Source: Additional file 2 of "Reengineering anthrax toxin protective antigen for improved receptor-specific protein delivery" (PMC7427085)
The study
The authors redirect anthrax protective antigen (PA), which assembles into a pore, to the surface receptor EpCAM by fusing it to a binding protein (DARPin Ac2). They compare PA designs for carrying proteins into cells and for their effects on the cells.

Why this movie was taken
It is one of a set of time-lapse films of living Flp-In 293-EpCAM-BirA cells (human, overexpressing EpCAM), each with a different PA construct. This file has no descriptive caption; from the text it is most likely PAm-Ac2 (PA mutated so it cannot bind its own receptors, fused to Ac2), but this is not certain. Grey is the transmitted-light image. Green should be LFN-eGFP, a fluorescent protein that binds assembled PA. The methods also add propidium iodide (red, marks permeable cells); whether it is displayed here is unsure. Methods give 50 nM PA and 100 nM LFN-eGFP, added just before imaging, at 37 °C. Single panel; clock in h:min:s, 0:00:00 to 21:26:40. Scale bar 100 µm.

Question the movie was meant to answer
Do the cells' shape, attachment and green signal change during incubation with this PA construct, and if so when?

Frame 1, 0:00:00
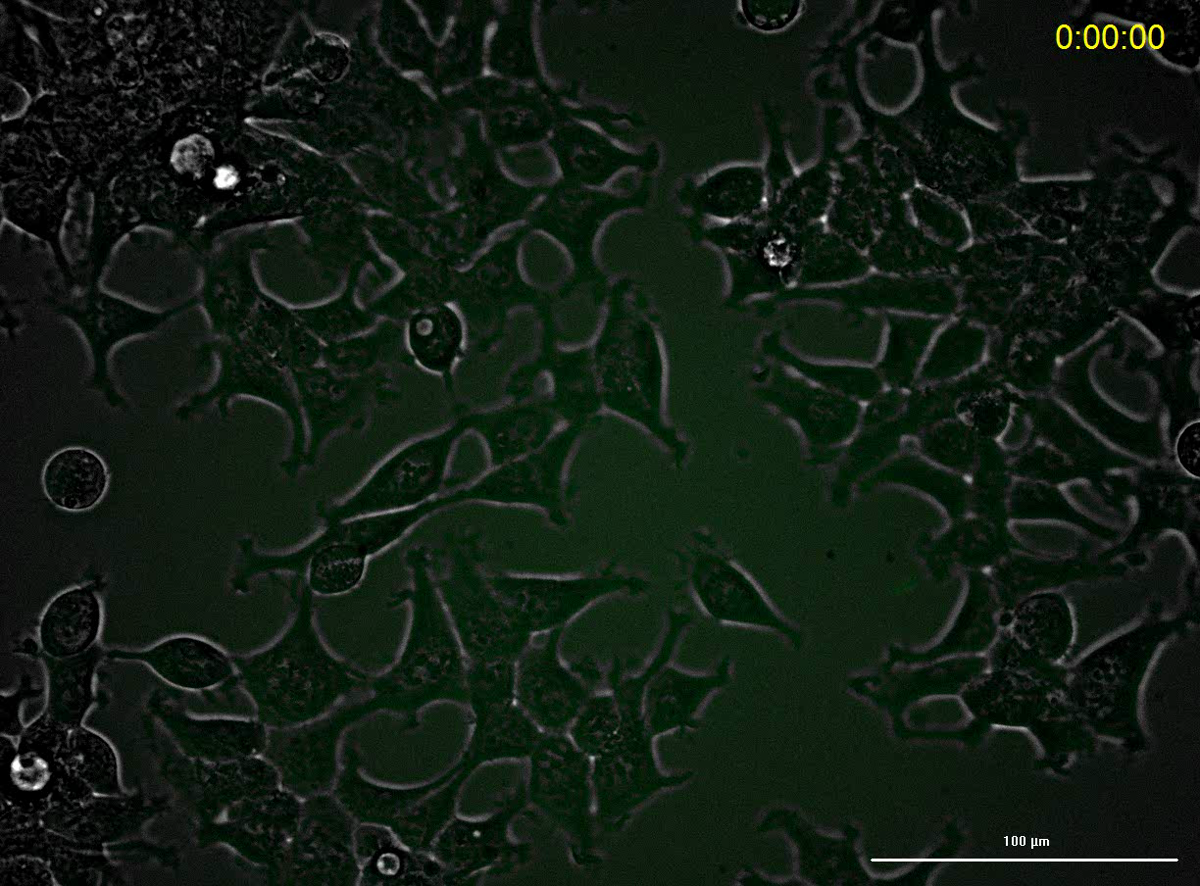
These human 293 cells overexpress EpCAM, a cell-surface glycoprotein that the Ac2 DARPin on the PA construct (probably PAm-Ac2) can use as a docking site. From other work, furin-type proteases at the cell surface clip bound PA, letting it assemble into ring-shaped prepores that bind LFN, here carrying eGFP. The complex is then endocytosed, and endosomal acid turns the prepore into a membrane-spanning pore that can pass cargo into the cytosol (PMC2866654). The experiment asks whether this binding and pore formation leave the cells healthy or change their shape and attachment.

At the start the cells look healthy and well anchored. Most are flat and polygonal or spindle-shaped, joined in open islands, and they hold concave free edges stretched between adhesive tips, a sign of actomyosin tension against firm attachments. A few rounded cells are probably in mitosis or loosely attached, and the few bright, granular bodies are probably cells that died beforehand. LFN-eGFP gives only a faint, diffuse signal in the cell-free medium, with the cells darker and no obvious rim or puncta, so little has visibly gathered on them yet. The signal's central bias probably reflects uneven illumination. Propidium iodide is evidently not displayed: even the dead-looking bodies carry none, so this film cannot report membrane permeability through that dye.

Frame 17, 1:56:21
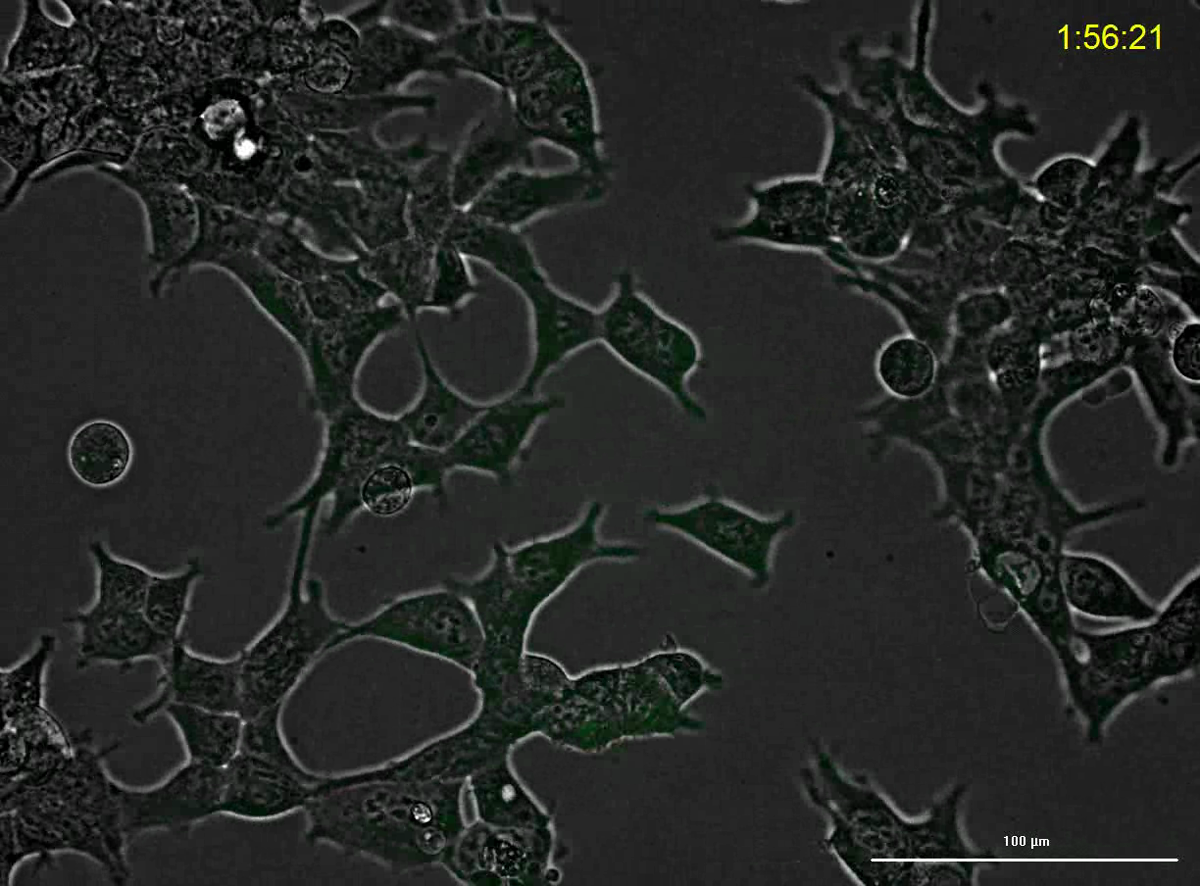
The cells are starting to hold LFN-eGFP, as expected if the PA construct has docked and assembled on them. From about 1:15 a weak signal emerges over cells while the medium stays dark, and by now it is patchy and clearest in the lower central cluster. Surface-bound, endosomal and cytosolic cargo cannot be told apart at this resolution. The diffuse medium signal faded in steps and was gone by 0:29, and it did the same in the companion film of PAm-sANTXR-Ac2, so it was probably mostly an imaging background.

The cells remain attached and motile but begin to give up ground. The islands draw together into thicker strands around smooth, rounded gaps, and the area they cover falls from about 70% of the field at 1:13 to 57% at 1:56. In the companion film it stays near 60%, so an early effect of this construct is more likely than ordinary 293 clustering. By 1:56 the outermost cells of the lower central cluster have pulled in their flat margins and turned knobbly. In the lower-left group, a rounded cell splits into two between 0:36 and 0:50 and then respreads beside its neighbour, probably a completed division. A thin-walled bleb beside one cell in the right-hand island is a further isolated sign of damage.

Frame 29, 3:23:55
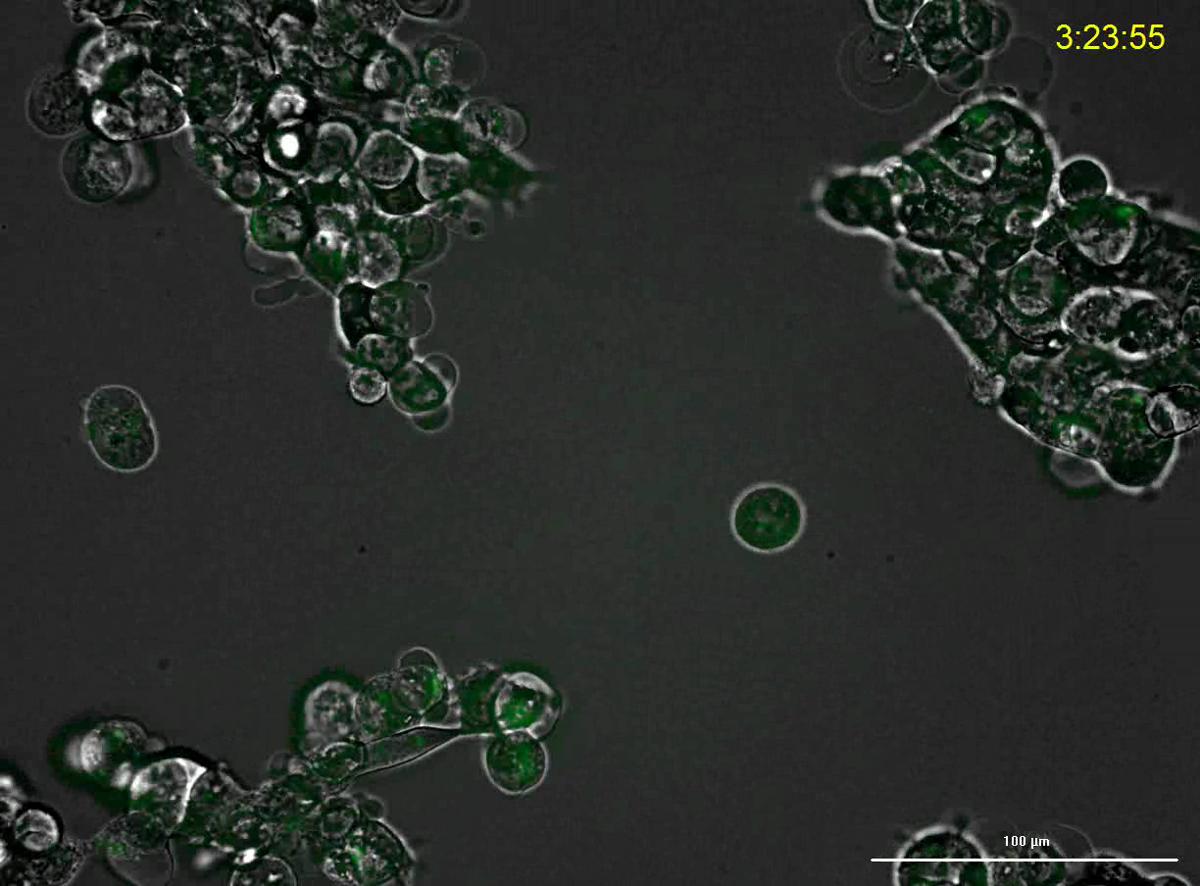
The cells are losing their hold on the substrate and becoming injured. The lower central cluster, where LFN-eGFP appeared clearest earlier, is rounding and blebbing by 2:03. By 2:25 the bridge to the upper network has gone and both sides have recoiled into clumps. The right-hand island resists longer, closing its gap only by 2:54. The area covered by cells drops from 57% of the field at 1:56 to about 29%, while in the companion film of PAm-sANTXR-Ac2 the cells are still spread at this time. Neighbours still cling together, so substrate anchorage fails before cell-cell adhesion. Even the isolated spindle cell rounds between 3:09 and 3:24, so pulling by neighbours is not required.

Large, clear blebs show membrane lifting off the cortex, driven by osmotic swelling, actomyosin pressure or both. My guess is that PA pores leak ions, perhaps at the surface. PA's natural receptor CMG2 shifts pore formation to more acidic pH and prevents premature pores (PMC2866654), EpCAM offers no such clamp, and the same laboratory added a receptor domain to stabilise the prepore and prevent lysis (PMC10192448). LFN-eGFP meanwhile strengthens into patches. The floating round cell becomes two blebbing bodies by 2:33, then looks like one oval by 3:02, so either its furrow regressed or two daughters now overlap.

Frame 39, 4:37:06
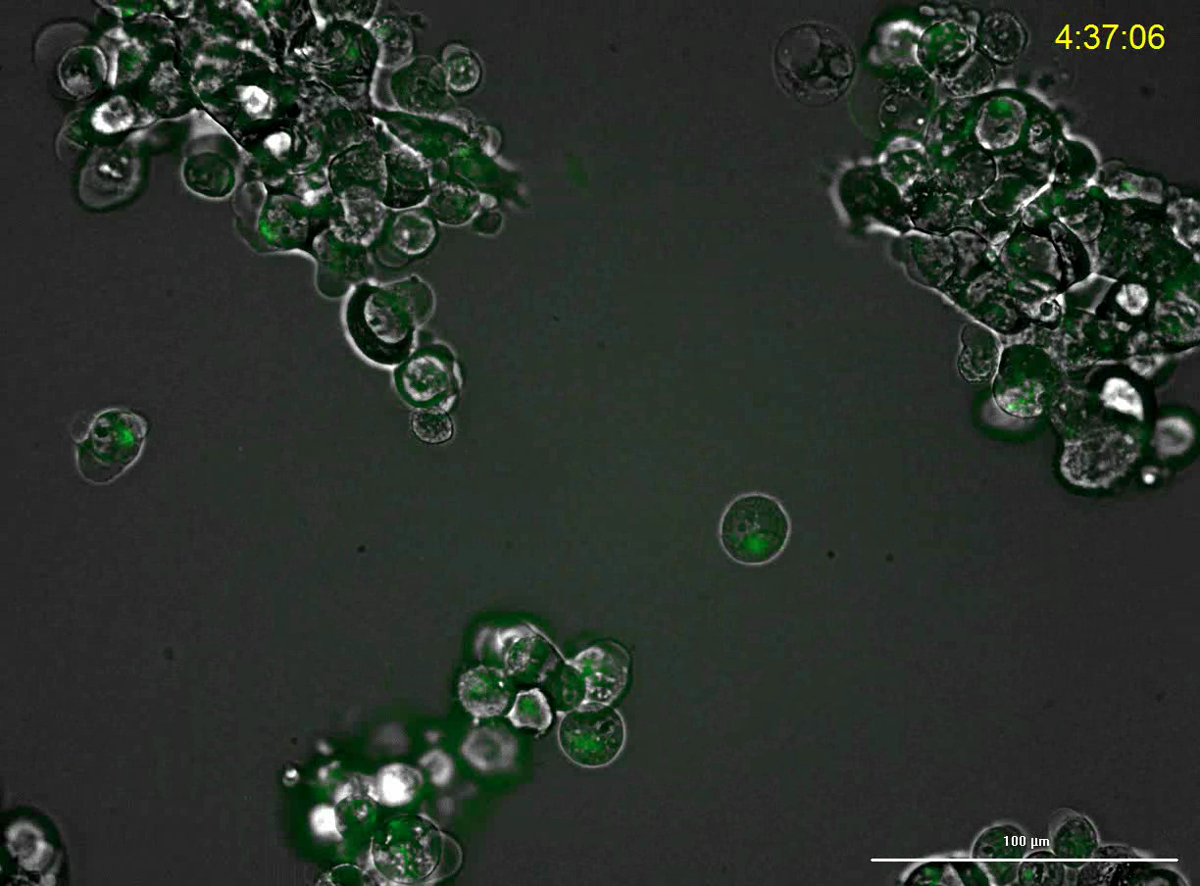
The remaining cell sheets are losing tension-bearing contacts as well as anchorage. In the lower strand, the last well-spread cell rounds up between 3:46 and 4:15. The narrowed bridge seems to part by 4:22, but rounded cells span or overlap the gap again by 4:30; one end gathers into a clump and the other lifts out of focus. The right-hand island's smooth, taut outline breaks into individual round cells, mostly after 4:00, although tapered tips there and in the upper-left cluster remain in place.

The floating oval body starts blebbing again by 3:31. Its protrusions change size and position between frames, even allowing for rotation, so actomyosin pressure on a weakened cortex probably contributes alongside any swelling, and it probably still has energy. The isolated round cell also raises small blebs at 4:22 to 4:30 that are gone by 4:37. In both, LFN-eGFP becomes concentrated to one side, consistent with endosomal clustering, though focus shifts affect its apparent pattern. This does not show delivery to the cytosol.

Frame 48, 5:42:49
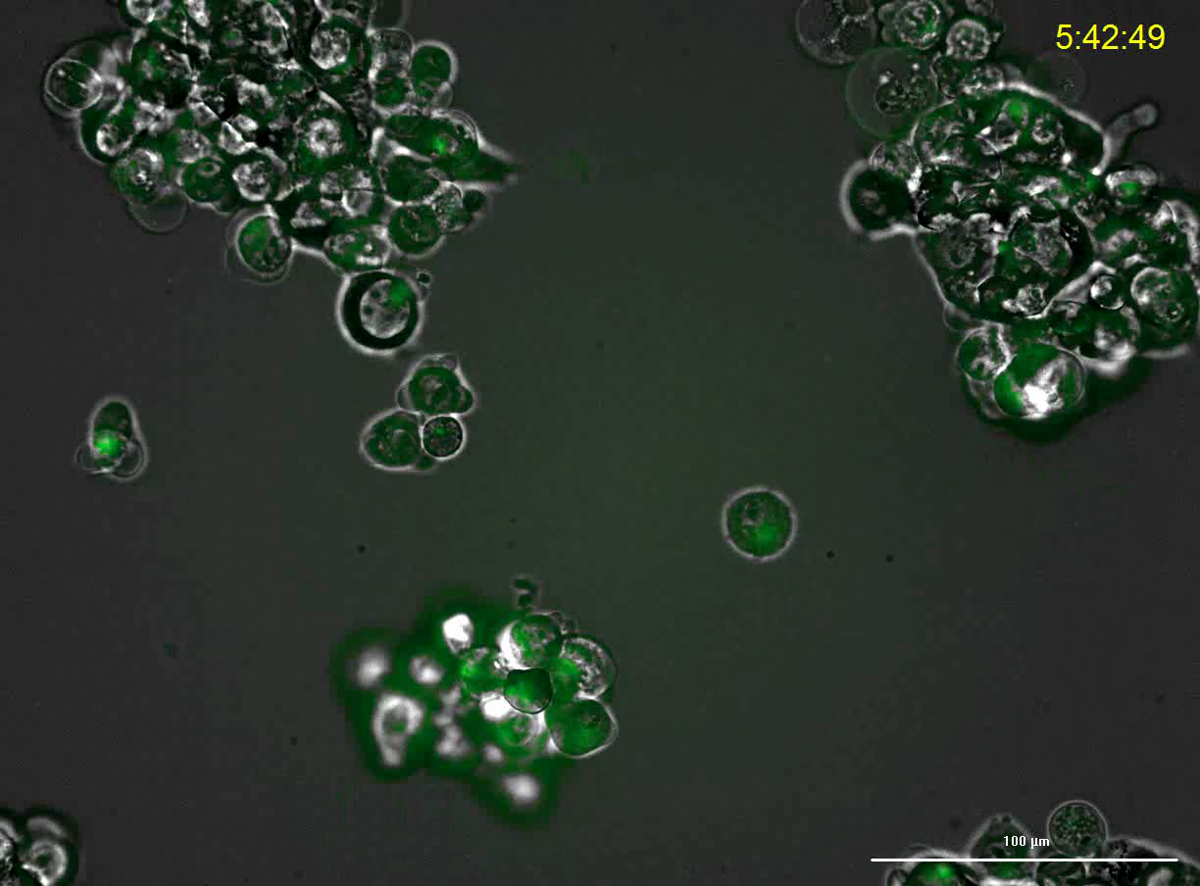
The cells now stay together mainly by gripping one another, with few anchors to the dish. By 4:51 the tail of the upper-left cluster breaks off as a three-cell group, which turns and changes arrangement but stays joined. The two ends of the lower strand draw into one clump by 5:28, probably pulled by the cells that still link them; part then lifts out of focus. The tapered tip on the upper-left cluster remains.

Injury takes two forms. At the top of the right-hand island, thin-walled balloons surround granular remnants, favouring osmotic swelling and probably a failing barrier. Elsewhere, blebs on the triplet and the floating pair or cell keep changing shape, and the isolated round cell raises one small bleb at 4:51 that soon goes, suggesting active cortices. Tubular protrusions extend from the lower clump at 4:59 and the right-hand island at 5:42; they may be stretched blebs or membrane tubes.

LFN-eGFP stays patchy, with a bright focus in the floating body, so cytosolic delivery remains unproven.

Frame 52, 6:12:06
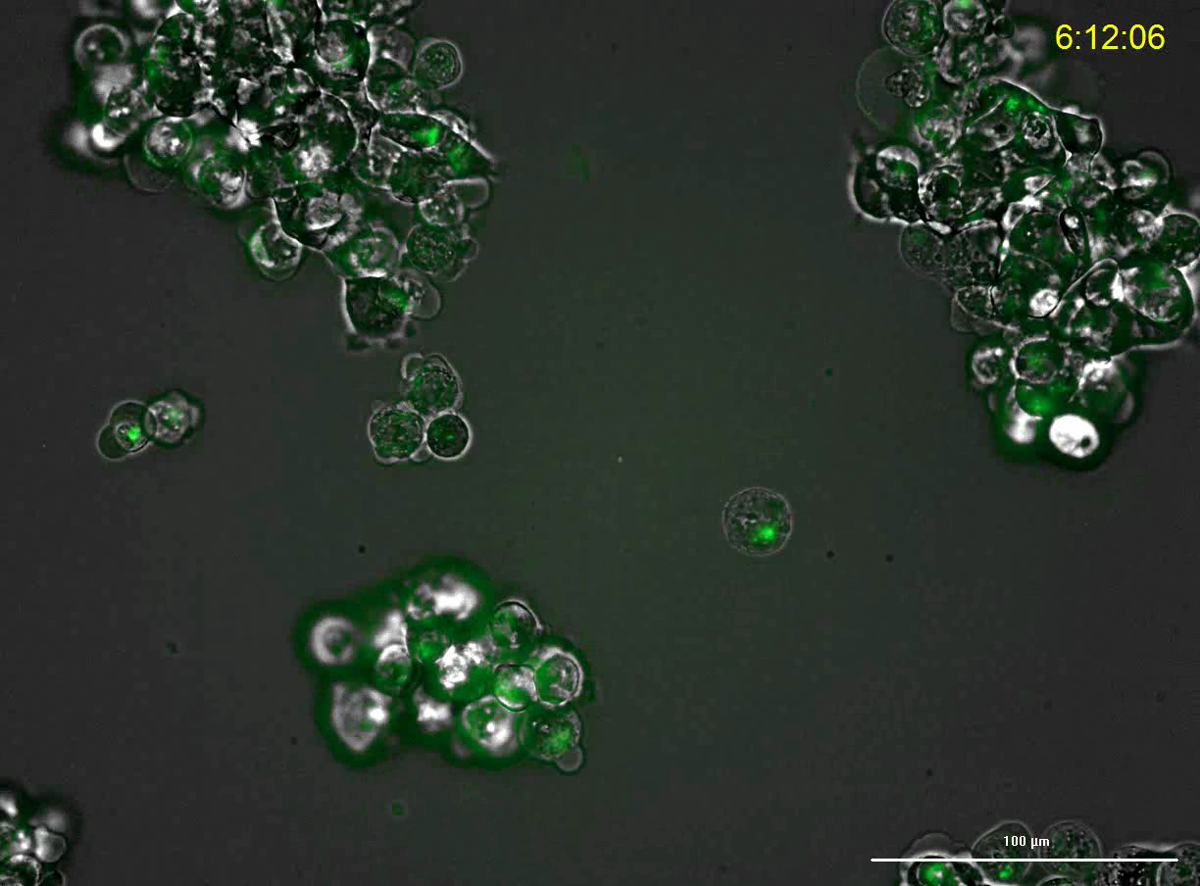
The cells are still active and cling to each other while their hold on the dish keeps weakening. Blebs on two cells of the triplet change shape from frame to frame, while their smooth, round partner shows almost none, so the cells' responses are uneven. The lower clump tilts and settles as a unit, bringing several separate round cells into focus near 6:04. In the right-hand island, the taut edge breaks up further into rounded cells. At the tip of the upper-left cluster, a rounded cell sits over a low body whose angular, ragged free edge comes into view when the focal plane shifts; that lower body is probably still gripping the dish.

The floating "cell" separates into two joined bodies by 5:57, overlaps, then shows as a pair again at 6:12. It is therefore probably two daughters that had been stacked vertically, though renewed furrowing is possible.

The isolated round cell shows a compact LFN-eGFP spot only when in focus, which fits clustered endosomes but does not demonstrate cytosolic entry.

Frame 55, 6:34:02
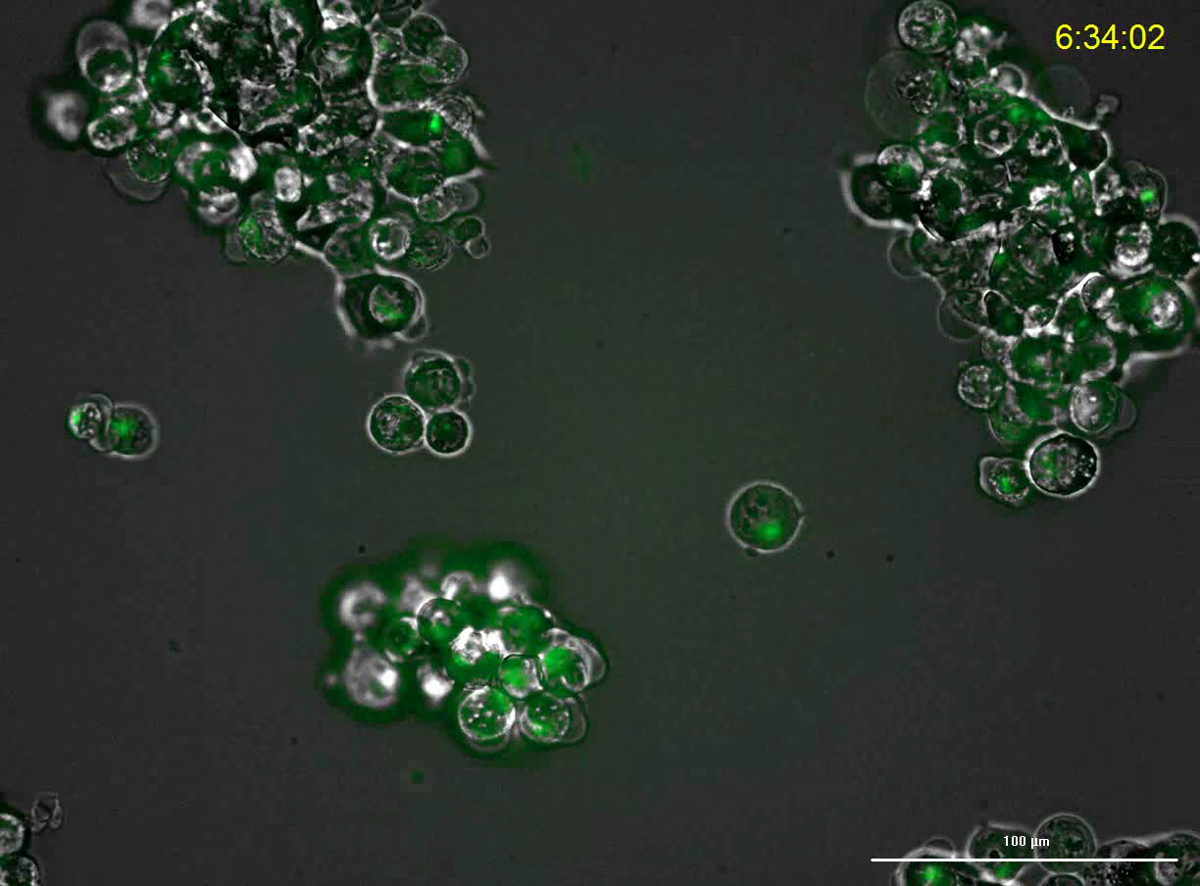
The cells have entered a slower phase: most are already round, and the visible activity is now in their cortices rather than in further sheet collapse. In the triplet, one cell pushes out a lobed bleb by 6:19 that is gone by 6:26, and its outline is nearly smooth by 6:34. Retraction is the likeliest explanation, although the bleb could have rotated out of view or pinched off. If retracted, its cortex was rebuilt with actin and myosin, which needs ATP. The thin-walled balloons atop the right-hand island barely change, which fits passive swelling around failing cells.

Cell-cell adhesion still holds: the triplet, lower clump and floating pair shift or rotate without separating. The pair stays two-bodied, supporting two joined cells. The rounded cell at the tip of the upper-left cluster hides the ragged body beneath it again at 6:34, a change of focal plane rather than of grip, and its link to neighbours persists.

LFN-eGFP in the isolated cell still sharpens and blurs with focus, so redistribution into the cytosol cannot be inferred.

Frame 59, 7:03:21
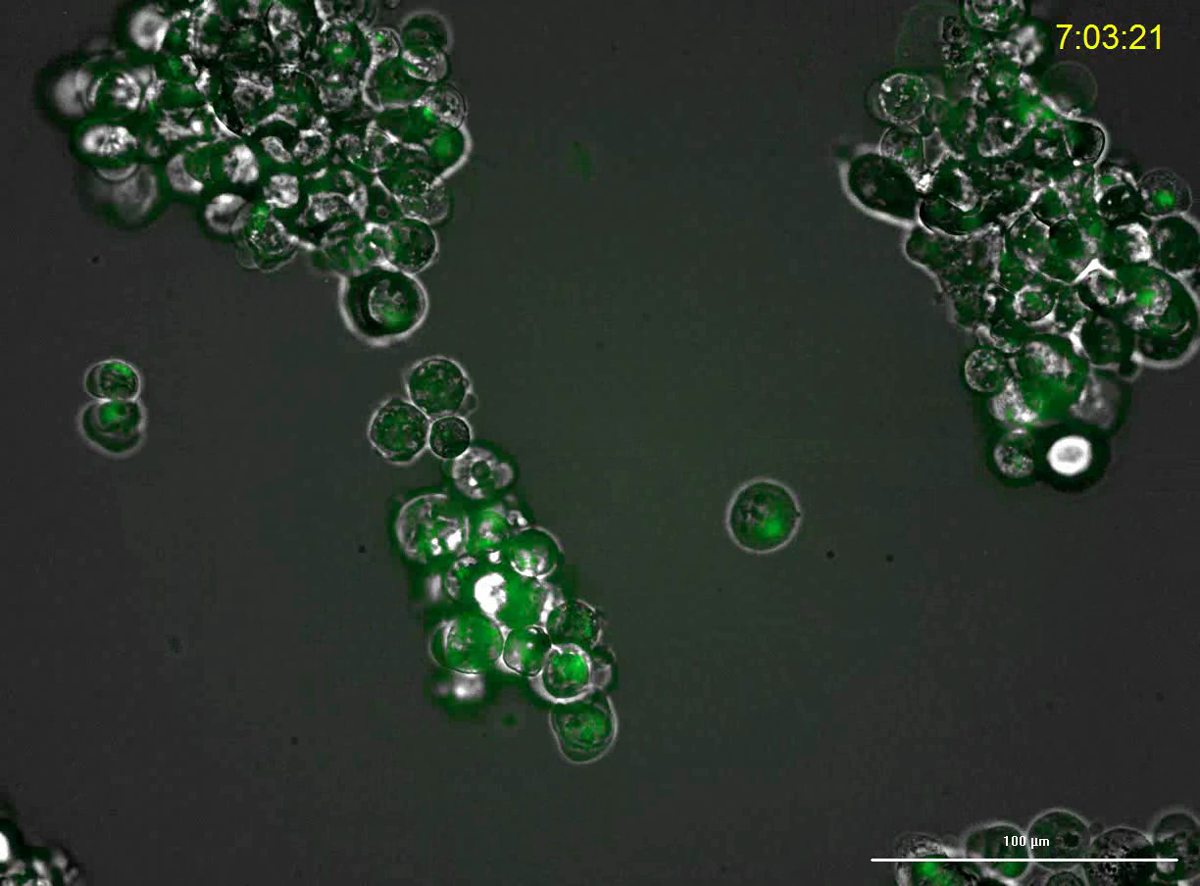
The cells keep losing their grip on the dish while holding on to one another. The lower clump swings round as a loose but joined body. Its raised side settles into focus by 6:56, and by 7:03 a cell at its tip lies against the small triplet cell. Settling or fluid motion probably drives this, and the frames cannot tell new adhesion from simple contact or overlap. At the foot of the right-hand island, the large round cell, briefly in focus at 6:34 to 6:41, goes out of focus again from 6:48, probably riding loosely on its neighbours.

The larger triplet cell that was nearly smooth at 6:34 blebs again by 6:41, forms a pronounced lobe at 6:56, then rounds off. This repeated cycle favours actomyosin-driven blebbing and retraction over bleb loss, so this cell probably still makes ATP. The small smooth partner shifts out of focus at 6:48 and returns, still joined.

The isolated cell and its off-centre LFN-eGFP patch stay put, suggesting a residual tether and little cargo redistribution.

